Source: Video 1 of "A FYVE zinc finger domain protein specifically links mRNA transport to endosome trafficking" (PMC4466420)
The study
The authors work with hyphae (long, filament-shaped cells) of the corn smut fungus Ustilago maydis. They ask how mRNAs and their binding proteins are connected to endosomes, and test a candidate protein, Upa1, chosen because its sequence contains a predicted lipid-binding FYVE domain and a PAM2 motif, a type of protein-binding motif.

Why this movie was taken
It is part of the basic description of where Upa1 is in the cell. One hypha of strain AB33upa1-Gfp is shown, untreated. Upa1 is fused at its C-terminus to Gfp and expressed from its own locus at wild-type level; the fusion is functional. Hyphal growth is induced by changing the nitrogen source. Single panel, one fluorescence channel, displayed inverted: darker means more Upa1-Gfp. 63x objective, 200 ms exposure, 150 frames, 0.2 s apart; the printed clock runs from 0 to 29.8 s. Scale bar 10 µm. Which end of the hypha is the tip is not labelled.

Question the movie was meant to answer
How is Upa1-Gfp distributed in the hypha, and does its signal change position over time, and if so how?

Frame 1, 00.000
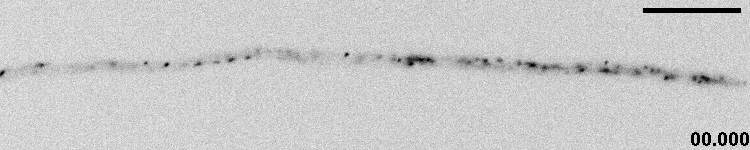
The hypha is a single, strongly elongated cell, about 75 µm of which lies in view, so it cannot rely on diffusion alone to distribute large cargo. Other work on *U. maydis* shows that early endosomes shuttle along its microtubules, with kinesin-3 and dynein driving opposite directions, and that they carry mRNAs bound by the RNA-binding protein Rrm4. What couples the mRNA machinery to the endosome is the open question. Upa1 is a candidate because its FYVE domain could bind PI3P, the lipid typical of early endosomes, while its PAM2 motif could bind the MLLE domain of a partner protein. Upa1-Gfp, made at wild-type level, therefore reports where the native protein sits.

At the start, much of the visible Upa1 is concentrated in discrete puncta along the whole hypha, over a weaker diffuse signal that is probably a cytoplasmic pool or out-of-focus puncta. In one half the puncta are mostly small and well separated; in the other they are denser and partly merge into clusters, which the close-up partly resolves into several foci. This pattern fits recruitment to small organelles, probably endosomes, but without an endosomal marker it could also reflect protein-RNA granules. Movement cannot be judged from one frame; if Upa1 rides on shuttling endosomes, puncta should travel micrometres within seconds, in both directions.

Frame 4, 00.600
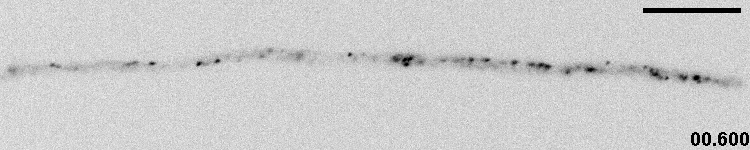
Upa1 is riding on moving carriers: within 0.6 s, several puncta in the sparsely populated half of the hypha travel about 1.2–1.5 µm, or roughly 2–2.5 µm/s. Two well-separated puncta advance away from the crowded half, while another nearby heads toward it. Each keeps its direction through successive steps, as expected for motor-driven transport rather than diffusion. Bulk cytoplasmic flow is unlikely to explain it, because opposing movements coexist and a few puncta barely shift.

The two-way traffic is what is known for early endosomes in *U. maydis*, which kinesin-3 and dynein move along microtubules (PMC4148197), and Rab5a-labelled endosomes in the same study's movie run at a similar speed of about 2 µm/s. This strengthens the endosome reading, although Rrm4-containing mRNPs riding on them would move identically. Without a known tip, neither direction can be assigned to a motor.

In the crowded half, the large cluster rearranges into a more compact group of foci, with one focus staying nearly in place, so probably several carriers were overlapping there, some mobile and some paused.

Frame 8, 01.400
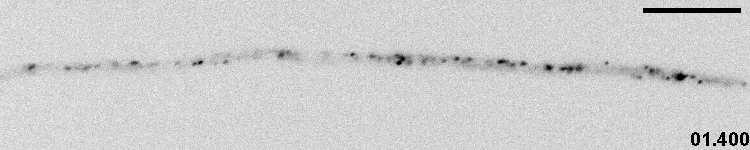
Upa1-positive carriers keep running in both directions and now pass through one another's positions, which suggests that the dark clusters are partly traffic crossings rather than fixed assemblies. In the crowded half, two puncta approach, overlap as one intense spot at about 1.0 s, then separate within 0.2 s. This is most simply read as opposing carriers passing, perhaps on neighbouring microtubules, though brief contact or reversal cannot be excluded. Another intense spot forms nearer that end of the visible hypha as puncta converge, so it need not mean new Upa1 recruitment.

In the sparse half, two puncta continue away from the crowded half, while two others move toward it. Each covers about 1.5–2.3 µm in 0.8 s, so the runs persist at roughly 2–3 µm/s. One of the outbound pair slows as it draws up beside a punctum that has barely moved. Faint puncta also emerge from the large cluster while its core only creeps. Upa1 therefore marks both running and paused or tethered structures.

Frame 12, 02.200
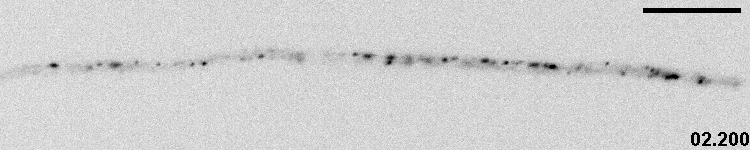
Upa1-positive carriers keep running, and one now turns round, so a carrier's direction is set by its own motors rather than by a shared flow. In the sparse half, the carrier that had been heading away from the crowded half draws up beside the held punctum, stays there until about 1.6 s and then leaves the way it came, covering about 0.6 µm by 2.2 s. The held punctum keeps its place, the two remain resolvable, and no comparable carrier appears on the far side, so reversal explains this better than crossing or fission. Such turns are known for *U. maydis* early endosomes and are attributed to binding of dynein or to hopping between oppositely oriented microtubules (PMC4148197). Nearby, one punctum runs steadily about 2.3 µm toward the crowded half while others cover about 2 µm the opposite way.

In the large cluster, two foci side by side across the hypha now travel together toward the sparse half at about 1.4 µm/s, so this core is mobile, not simply anchored; the foci may be linked or merely moving in parallel. Farther into the crowded half, most traceable puncta head the same way, but one intense focus slows almost to a stop. A small peripheral punctum remains fixed, which argues against whole-cell drift.

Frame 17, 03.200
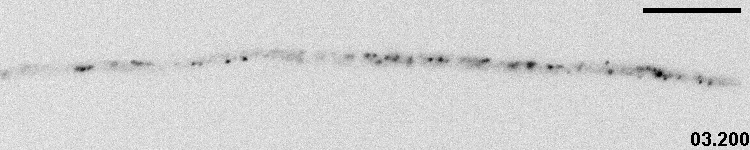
Upa1-positive carriers pause, turn, restart and separate independently, so their grouping is transient. In the crowded half, the intense focus that had nearly stopped resolves into separate structures. One runs about 2 µm toward the sparse half, another hovers near its starting point, and a fainter one appears to move slightly the opposite way. Co-localised carriers, some released and others held, explain this most simply; fission of one endosome remains possible. A neighbouring single punctum runs steadily at about 1.9 µm/s toward the sparse half.

In the sparse half, the carrier that had just turned beside the held punctum runs on about 2.4 µm toward the crowded half while the held one stays put. The turn therefore led into a sustained run, as expected if one set of motors took over from the other. An oncoming punctum slows to a stop as the two close in, without yet meeting. Elsewhere, another carrier advances at nearly 3 µm/s and overlaps an oncoming one, darkening the spot without requiring Upa1 recruitment. The peripheral punctum still stays fixed.

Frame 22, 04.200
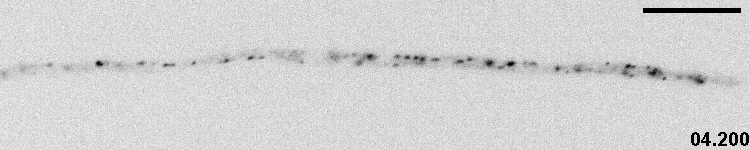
Upa1-positive carriers pass through encounters without losing their direction, so meeting another carrier does not generally stop transport. In the sparse half, the spot formed by overlap in the last interval resolves: its intense member continues steadily toward the crowded half, covering about 1.8 µm in 1 s, while a fainter one leaves the opposite way at nearly 3 µm/s. This supports the crossing interpretation. The other closing pair coincides at about 3.6 s, then separates into weaker puncta, two heading toward the crowded half and one away. At least three carriers may have overlapped there, though contact-induced fission is possible.

In the crowded half, several foci converge into one intense focus that then travels about 1.4 µm toward the sparse half in 0.6 s while staying compact. Probably some carriers travel together or are tethered, but fusion cannot be excluded. Beside it, another intense spot spreads into a row of separate foci. The peripheral punctum and the paused sparse-half punctum stay put, again indicating local control rather than cytoplasmic flow.

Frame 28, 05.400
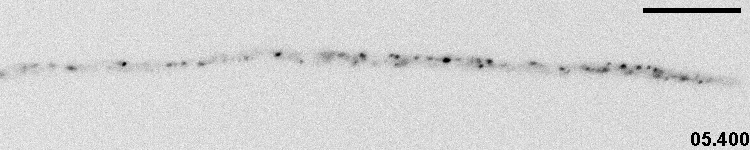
Upa1-positive carriers again pass through crossings, and some apparently pair up before moving on. In the sparse half, the intense punctum resolves into two puncta leaving in opposite directions. One covers about 2.4 µm toward the crowded half and slows at the end, while the other runs about 2.9 µm the opposite way in 1.2 s. Overlapping opposing carriers best explain this, although fission is possible. Nearer the crowded half, two foci heading toward it close up into one intense punctum, which then advances about 1 µm as a unit. They may have become linked or may simply be aligned; this could also be fusion.

In the crowded half, a carrier running toward its far end at about 2 µm/s meets a slower oncoming one, and their merger makes the most intense spot now visible. Its sudden brightness needs no new Upa1 recruitment. Farther along, a cluster spreads into separate puncta, one of which barely moves, so moving and held carriers still coexist within that cluster.

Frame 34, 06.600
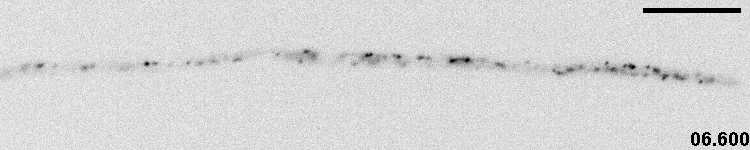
Upa1-positive carriers keep shuttling both ways, and one shows that slowing can be temporary. In the sparse half, the intense punctum that had slowed after its last crossing accelerates again toward the crowded half, from about 1 to nearly 3 µm/s, probably as its motors re-engage. Another runs about 3 µm the opposite way.

The two foci that closed up earlier travel together for about 2.9 µm at a steady 2.4 µm/s, passing the fixed peripheral punctum without stopping. Staying together this far favours physical linkage or fusion over chance alignment, though it does not prove either. They now meet a diffuse group that contracts and then moves about 1.4 µm toward them.

In the crowded half, the most intense spot breaks into a row of foci by 6.0 s, then foci gather again into an elongated patch. Transient overlap explains this better than stable fusion. Nearby, an oncoming focus closes on one that only creeps, so mobile and restrained carriers remain neighbours.

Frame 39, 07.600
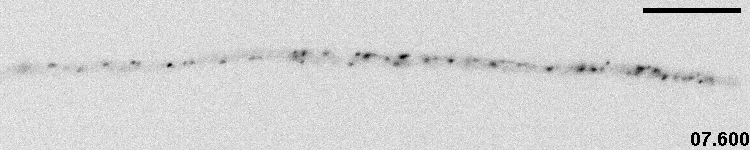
Upa1-positive carriers still switch individually between pausing and running, and most encounters again resolve without stopping them. In the sparse half, one punctum waits about 0.4 s and then runs toward the crowded half at nearly 3 µm/s. A neighbour ahead of it covers about 1.3 µm the same way and stalls, while another just behind barely moves. Such different behaviour on one stretch points to motor engagement controlled carrier by carrier.

The intense punctum advances another 2.3 µm, and a faint oncoming one visible before they met reappears behind it, which makes passing more likely than fission here.

The pair that had met the diffuse group overlaps it, then a weaker punctum emerges on the far side at about 2 µm/s while the group creeps back toward the sparse half. At least one carrier probably passed through, so the pair's stable fusion is less certain. In the crowded half, the elongated patch disperses as its intense focus runs toward the sparse half. Nearby, opposing foci merge into a new intense spot, outcome still open.

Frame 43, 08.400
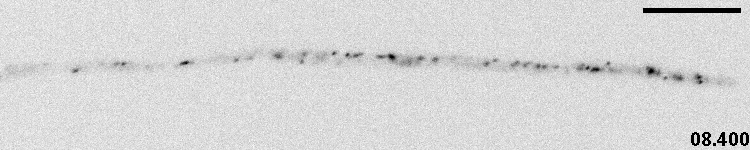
Upa1-positive carriers keep crossing, and two encounters show that neither carrier needs to give way. In the sparse half, opposing puncta moving at about 2 µm/s coincide as one darker spot at 8.2 s and begin to separate by 8.4 s, most simply passing, though a brief interaction is possible. Behind them, another carrier runs about 2.3 µm toward the crowded half at nearly 3 µm/s. The long-tracked intense punctum instead catches up with nearly stationary foci and slows as they overlap; whether it is held there is still open.

Near the middle of the hypha, a compact, intense focus moves about 1.3 µm toward the sparse half while the diffuse signal beside it drifts the opposite way, so they were separable structures. From a neighbouring cluster, one focus breaks away at about 3 µm/s and reaches it, while the remaining foci creep toward the sparse half. This probably reflects release of one carrier rather than fission. Deeper in the crowded half, one cluster tightens while another spreads, and small edge puncta stay fixed.

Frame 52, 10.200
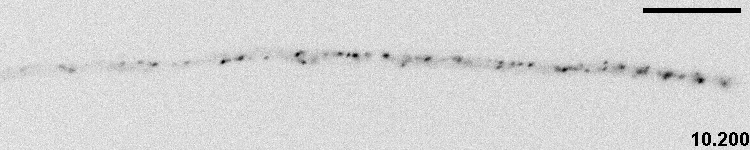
Upa1-positive carriers keep moving independently: one escapes a hold and another turns round. In the sparse half, the long-tracked intense punctum leaves the nearly stationary foci and covers about 4 µm toward the crowded half at about 2.3 µm/s, ending beside an oncoming carrier. Nearer the distal end, the fast carrier from the last interval stops at about 8.8 s, lingers and then runs back outward. No comparable punctum continues ahead of it, so this is most simply a reversal rather than a crossing. Between them, the punctum leaving the 8.2 s crossing runs about 3.3 µm toward the crowded half, supporting passage without arrest.

In the crowded half, foci converge into one dark spot at 9.0 s, which draws out by 9.2 s and then resolves. One focus stays almost in place while another runs toward the far end of the crowded half at about 2.3 µm/s. Transient overlap of carriers explains this most simply, although fission is possible. An oncoming focus covers about 2.5 µm toward the sparse half, and the two now meet.

Near the middle, the compact focus first creeps, then speeds up to about 2.3 µm/s toward the sparse half and joins a row of foci, two of which had barely moved. The same stretch thus holds both paused and running carriers.

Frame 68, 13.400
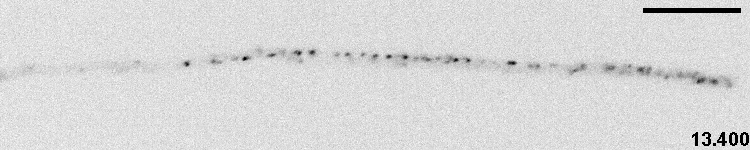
Upa1-positive carriers sustain long runs through successive encounters, but some encounters end in a hold. The meeting in the crowded half resolves by 10.8 s: an intense focus leaves toward the sparse half, while weaker signal separates behind it. That focus covers about 5.3 µm by the end of the interval, at about 1.4–2.2 µm/s. An oncoming focus overlaps it at about 11.8 s, and one reappears beyond it on the expected path at about 2 µm/s; passing is again the simplest reading. At the far end of the crowded half, where the visible hypha stops, a carrier moves out, waits for about 1 s and comes back.

Near the middle, foci gather into one dark spot at 12.4 s and spread into a row by 12.8 s. In the sparse half, the long-tracked intense punctum meets an oncoming carrier at about 10.6 s and their joint signal stays put for about 0.8 s. One part then continues outward at about 2 µm/s while the other only creeps toward the middle, so a run of more than 20 µm ends in a hold.

The distal sparse half has lost nearly all distinct puncta, leaving weak diffuse signal. Two carriers, including the one that had turned, run outward toward the edge of view and fade from sight by about 12.6 s, while the inbound ones move toward the middle. Traffic in both directions thus probably emptied that stretch, although bleaching and loss of focus could contribute.

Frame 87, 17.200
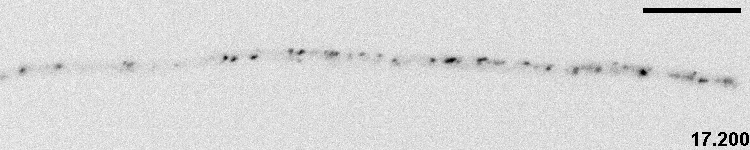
Upa1-positive carriers repopulate the distal sparse half from both sides, supporting a traffic gap there rather than lasting loss of carriers or widespread Upa1 release. One signal enters from beyond the field by 14.0 s, runs inward at nearly 2 µm/s and slows. By 16.0 s it resolves into two foci: one lingers while the other continues toward the crowded half at about 1.8 µm/s. Meanwhile, puncta from near the middle spread out toward the empty stretch, so opposing transport refills it.

Near the middle, foci form a large, intense cluster that creeps toward the sparse half at about 1 µm/s. It overlaps further foci by 16.6 s, then its intense core advances about 1.4 µm in 0.6 s, while an elongated signal appears behind it. Passage of opposing carriers probably explains this, though fission or exchange remains possible. Deeper in the crowded half, another intense spot forms by 16.6 s and then shifts less than 1 µm, so accumulation and slow movement still coexist with rapid runs.

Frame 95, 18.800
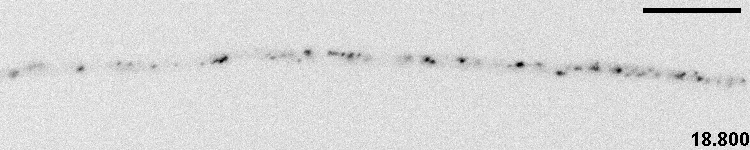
Upa1-positive carriers keep to individual schedules, and the large cluster near the middle again proves temporary. It creeps toward the sparse half, then breaks into separate foci by 18.0 s. One of these moves back toward the crowded half and meets a fainter oncoming carrier travelling at about 2.3 µm/s. They overlap as one intense spot by 18.6 s, outcome still open. Beside it, a focus runs steadily about 3.8 µm deeper into the crowded half at 2.4 µm/s, as expected for sustained motor-driven transport.

The crowded half's intense spot, nearly stalled before, now advances about 2.5 µm toward the sparse half, so its accumulation was not a fixed anchor. Near it, an edge punctum moves about 1.5 µm and then halts for 1 s.

In the distal sparse half, the inward-moving carrier covers about 1.5 µm in 0.6 s, then slows sharply. Closer to the middle, two foci close up and barely move, probably paused side by side, although tethering or fusion is possible.

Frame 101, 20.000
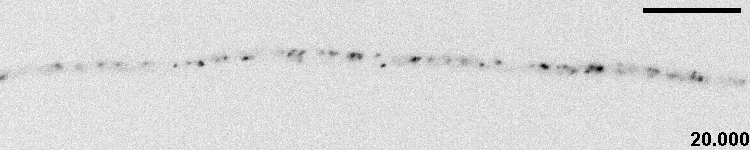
Upa1-positive carriers resolve two more overlaps into separate runs, and two that had lingered leave the way they came or with a passing carrier. The open encounter near the middle breaks up by 19.2 s: a compact focus runs about 2 µm toward the far end of the crowded half, while weaker, spread-out signal drifts more slowly toward the sparse half. Passing remains the simplest reading, although fission or exchange could look the same.

In the crowded half, an intense spot elongates and then divides. Its main focus runs steadily at about 2 µm/s toward the far end, while a weaker one leaves toward the sparse half. At the halted edge punctum, a carrier already running toward the far end coincides with it at the start of the interval, and the joint signal moves on about 2.7 µm at about 2.3 µm/s, leaving no focus where the punctum had stood. The punctum, which had come from the far-end side, was therefore not permanently anchored and was probably turned back or carried along. It nears a cluster formed as an oncoming focus joined one that barely moved, again concentrating Upa1 locally by traffic.

In the distal sparse half, the slowed inward carrier creeps and then resolves into two foci that separate. Closer to the edge of view, the carrier that had entered and lingered there moves back outward and leaves by 20.0 s, another reversal.

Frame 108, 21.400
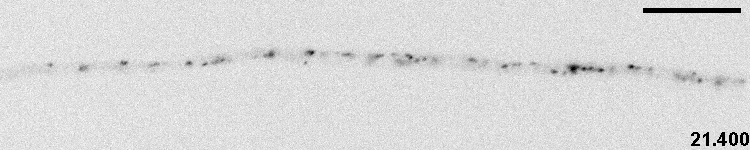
Upa1-positive carriers again pass at close range, and the crowded half's largest cluster turns out to be mobile and separable. Beside that cluster, an intense focus heading toward the far end of the crowded half resolves into two foci and meets an oncoming group by 20.8 s. By 21.4 s, one focus has emerged toward the sparse half at about 1.5 µm/s, while the other signal has probably continued into the cluster. Passing explains this most simply, although exchange or reversal is possible.

The cluster itself creeps toward the sparse half at about 1.3 µm/s, sheds a small focus the opposite way, then draws out into a row behind an intense core. Its components are therefore probably loosely associated carriers rather than one large endosome. Farther out, another intense focus holds still for 0.8 s before giving way to weaker, spread-out foci.

In the distal sparse half, one carrier covers about 2.5 µm inward and slows, while two puncta nearer the middle barely move for 1 s, so pausing remains local.

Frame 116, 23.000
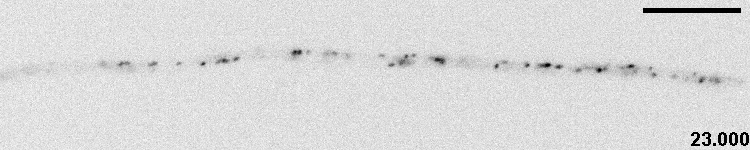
Upa1-positive carriers from the crowded half's largest cluster now leave in both directions, which supports the earlier reading of a loose association. Its intense core speeds up from under 1 to about 1.9 µm/s and covers about 2.7 µm toward the sparse half. A smaller focus, resolved from the row by 22.0 s, follows at the same pace about 1.2 µm behind, probably driven by the same type of motor. Another focus runs the opposite way at about 2 µm/s, then slows to about 1 µm/s as it meets other signal and darkens, probably through overlap.

Near the middle, an intense focus stays in place for about 0.8 s, then shifts about 1.4 µm toward the sparse half as another focus closes in. By 22.8 s they form one elongated spot, outcome open. A neighbouring cluster releases a focus toward the crowded half while its remainder lingers.

The distal sparse half again loses its outermost distinct punctum, while another creeps inward and fades, so the refilling seen there was itself temporary.

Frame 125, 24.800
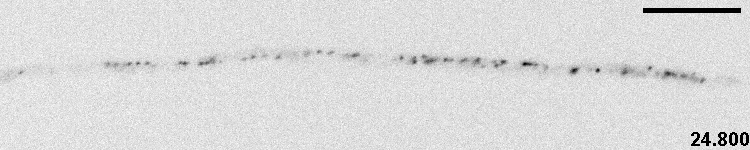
Upa1-positive carriers now disperse from several dark spots at once, so signal that was concentrated in clusters becomes chains of smaller puncta. Near the middle, the elongated spot left open in the last note breaks up by 24.0 s, and weaker foci then lie on both sides of it. This suggests that separate carriers had overlapped there, although fission remains possible.

In the crowded half, the smaller follower catches up with the intense core by 23.6 s. Their joint signal then slows and later advances toward the sparse half, trailing weaker foci; which focus leads can no longer be told. Beside them, a dark focus stays nearly fixed for 1.8 s. A fainter oncoming one reaches it, and an intense focus then leaves toward the sparse half at about 1.9 µm/s. Holding is thus specific to one carrier, not to that stretch of hypha.

In the distal sparse half, a carrier enters from beyond view and runs inward at about 1.5 µm/s, so traffic is beginning to refill the gap again.

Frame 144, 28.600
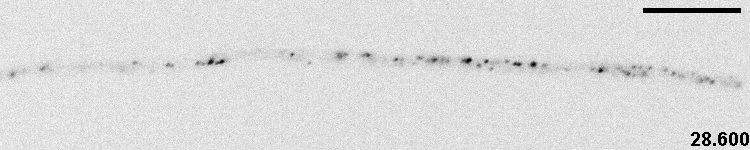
Upa1-positive carriers still run both ways, but some stay put for seconds while their neighbours disperse. In the crowded half, one focus remains almost fixed for the whole 3.8 s, probably the one already held in the last note, while foci around it come and go. This suggests a tether or prolonged loss of motor engagement rather than a barrier.

In the sparse half, a small group stays within a stretch of about 2 µm, its foci shuffling back and forth, and becomes darker and longer as puncta reach it from both the distal side and the middle. The stretch just beyond it, toward the middle, meanwhile loses nearly all its puncta, because some run into the group and another moves off toward the middle. Held carriers accumulating there explain this without new Upa1 recruitment, although docking is possible. In the distal sparse half, the carrier that had entered stops at about 26.4 s, holds for about 1 s and then edges back outward.

Deeper in the crowded half, foci compact into one dark spot at 25.4 s and separate by about 2.3 µm within 0.6 s. By 27.4 s, nearby puncta form two parallel rows about 0.7 µm apart across the hypha, compatible with separate microtubule tracks, then scatter into weaker foci.

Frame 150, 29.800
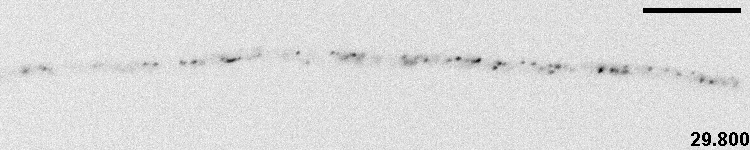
Upa1-positive carriers that had accumulated in the sparse half now split up, so this group was a temporary hold rather than stable docking. Its two intense foci advance toward the middle at only about 1.2–1.5 µm/s. The rear one catches up, and together they form an elongated signal entering the stretch that had emptied. Weaker foci stay behind or creep the opposite way, opening a gap of about 2.5 µm. Different motor engagement on loosely associated carriers probably explains this; fusion of the leading pair remains possible.

In the crowded half, one intense focus holds its position for the whole 1.2 s while signal beside it condenses into a short row, so holding and local redistribution persist together.

Over the 30 s, Upa1-Gfp stays concentrated on puncta that run both ways at up to about 3 µm/s, pause, turn and regroup. Its total signal falls by about 40%, most likely through photobleaching, so the movie cannot show whether Upa1 is also lost from the puncta. The behaviour fits shuttling endosomes, but showing that these puncta are endosomes, or carry Rrm4 and mRNA, needs co-labelling.

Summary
The Upa1-Gfp hypha maintains long-range traffic of discrete Upa1-positive carriers, which appear as puncta over a weaker diffuse signal from 0 s to 29.8 s. By 0.6 s, individual carriers run about 2–2.5 µm/s in opposite directions; later runs reach about 3 µm/s. One intense carrier can be followed for more than 20 µm, from the distal sparse half to the edge of the middle, in the first 11 s. Coexisting opposing runs, pauses, restarts and turns fit motor-driven transport better than diffusion or bulk flow. In *U. maydis*, kinesin-3 and dynein are known to move early endosomes this way (PMC4148197).

Encounters usually resolve into opposite runs (1.0–1.4, 4.2–5.4 and 18.6–19.2 s), so most dark spots are probably overlapping carriers, although fission or exchange could look similar. Some carriers instead reverse: beside a held punctum at 1.6 s, alone in the distal sparse half at 8.8 s, and after lingering there at 15.6–20.0 s. Clusters form, creep and disperse, notably at 17.2–18.0 and 21.4–24.8 s. Some foci hold for seconds while neighbours run (23.0–29.8 s), and a few edge puncta stay fixed almost throughout. The distal sparse half empties by 13.4 s as carriers leave both outward and inward, refills from both sides by 17.2 s, then thins and begins to refill again at 23.0–24.8 s. Total signal falls by about 40%, most likely through bleaching, so the movie says little about slow gain or loss of Upa1.

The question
Upa1-Gfp is concentrated in puncta along the whole visible hypha, unevenly spaced and over a weak diffuse signal, and it does change position. Most traceable puncta run processively both ways at about 1–3 µm/s, while others creep, pause, turn or stay fixed. The movie answers this clearly for distribution and movement. Frames 0.0, 4.2, 10.2, 20.0 and 29.8 s show the changing pattern; consecutive frames at 0.0–1.4 and 5.4–6.6 s show directed runs. It only supports endosomal localisation: it has no endosomal, Rrm4 or mRNA marker, and no motor or microtubule perturbation. The study's companion movies help: after the microtubule drug benomyl, Upa1-Gfp puncta stand still, and Rab5a-labelled endosomes alone show the same two-way traffic at about 2 µm/s. The visible hypha stops at the far end of the crowded half, but whether that end is the tip or a septum is not labelled, so directions cannot be assigned to motors.

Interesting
1. One focus holds within about 0.3 µm from 23.0 to 29.8 s while neighbours pass. Selective tethering or motor disengagement could explain this. I am confident of the holding, not its cause. Two-colour imaging with motors, microtubules and an endosomal marker would test it.

2. Some foci travel together: a pair covers about 2.9 µm by 6.6 s, before its identity becomes uncertain on meeting a diffuse group. Physical linkage could let carriers share motors, but chance alignment or fusion remains possible. Confidence is low to moderate; faster, higher-resolution tracking compared with simulated independent traffic, plus photoconversion of one carrier, would help.

3. Carriers turn where the visible hypha ends: one moves out, waits and returns at about 10–13 s, and another stands at the end for about 3 s before a carrier leaves it again at 21.4–23.0 s. None leaves the field there, whereas carriers enter and leave at the opposite edge. In *U. maydis*, dynein collected at microtubule plus-ends is known to turn arriving endosomes around (PMC4148197), and such an end could lie here. The reversals far from the end show that turning is not confined to it. Confidence is high that the signal returns and moderate that the same carrier does; marking the tip, septa and microtubule plus ends, and following single photoactivated carriers, would test it.

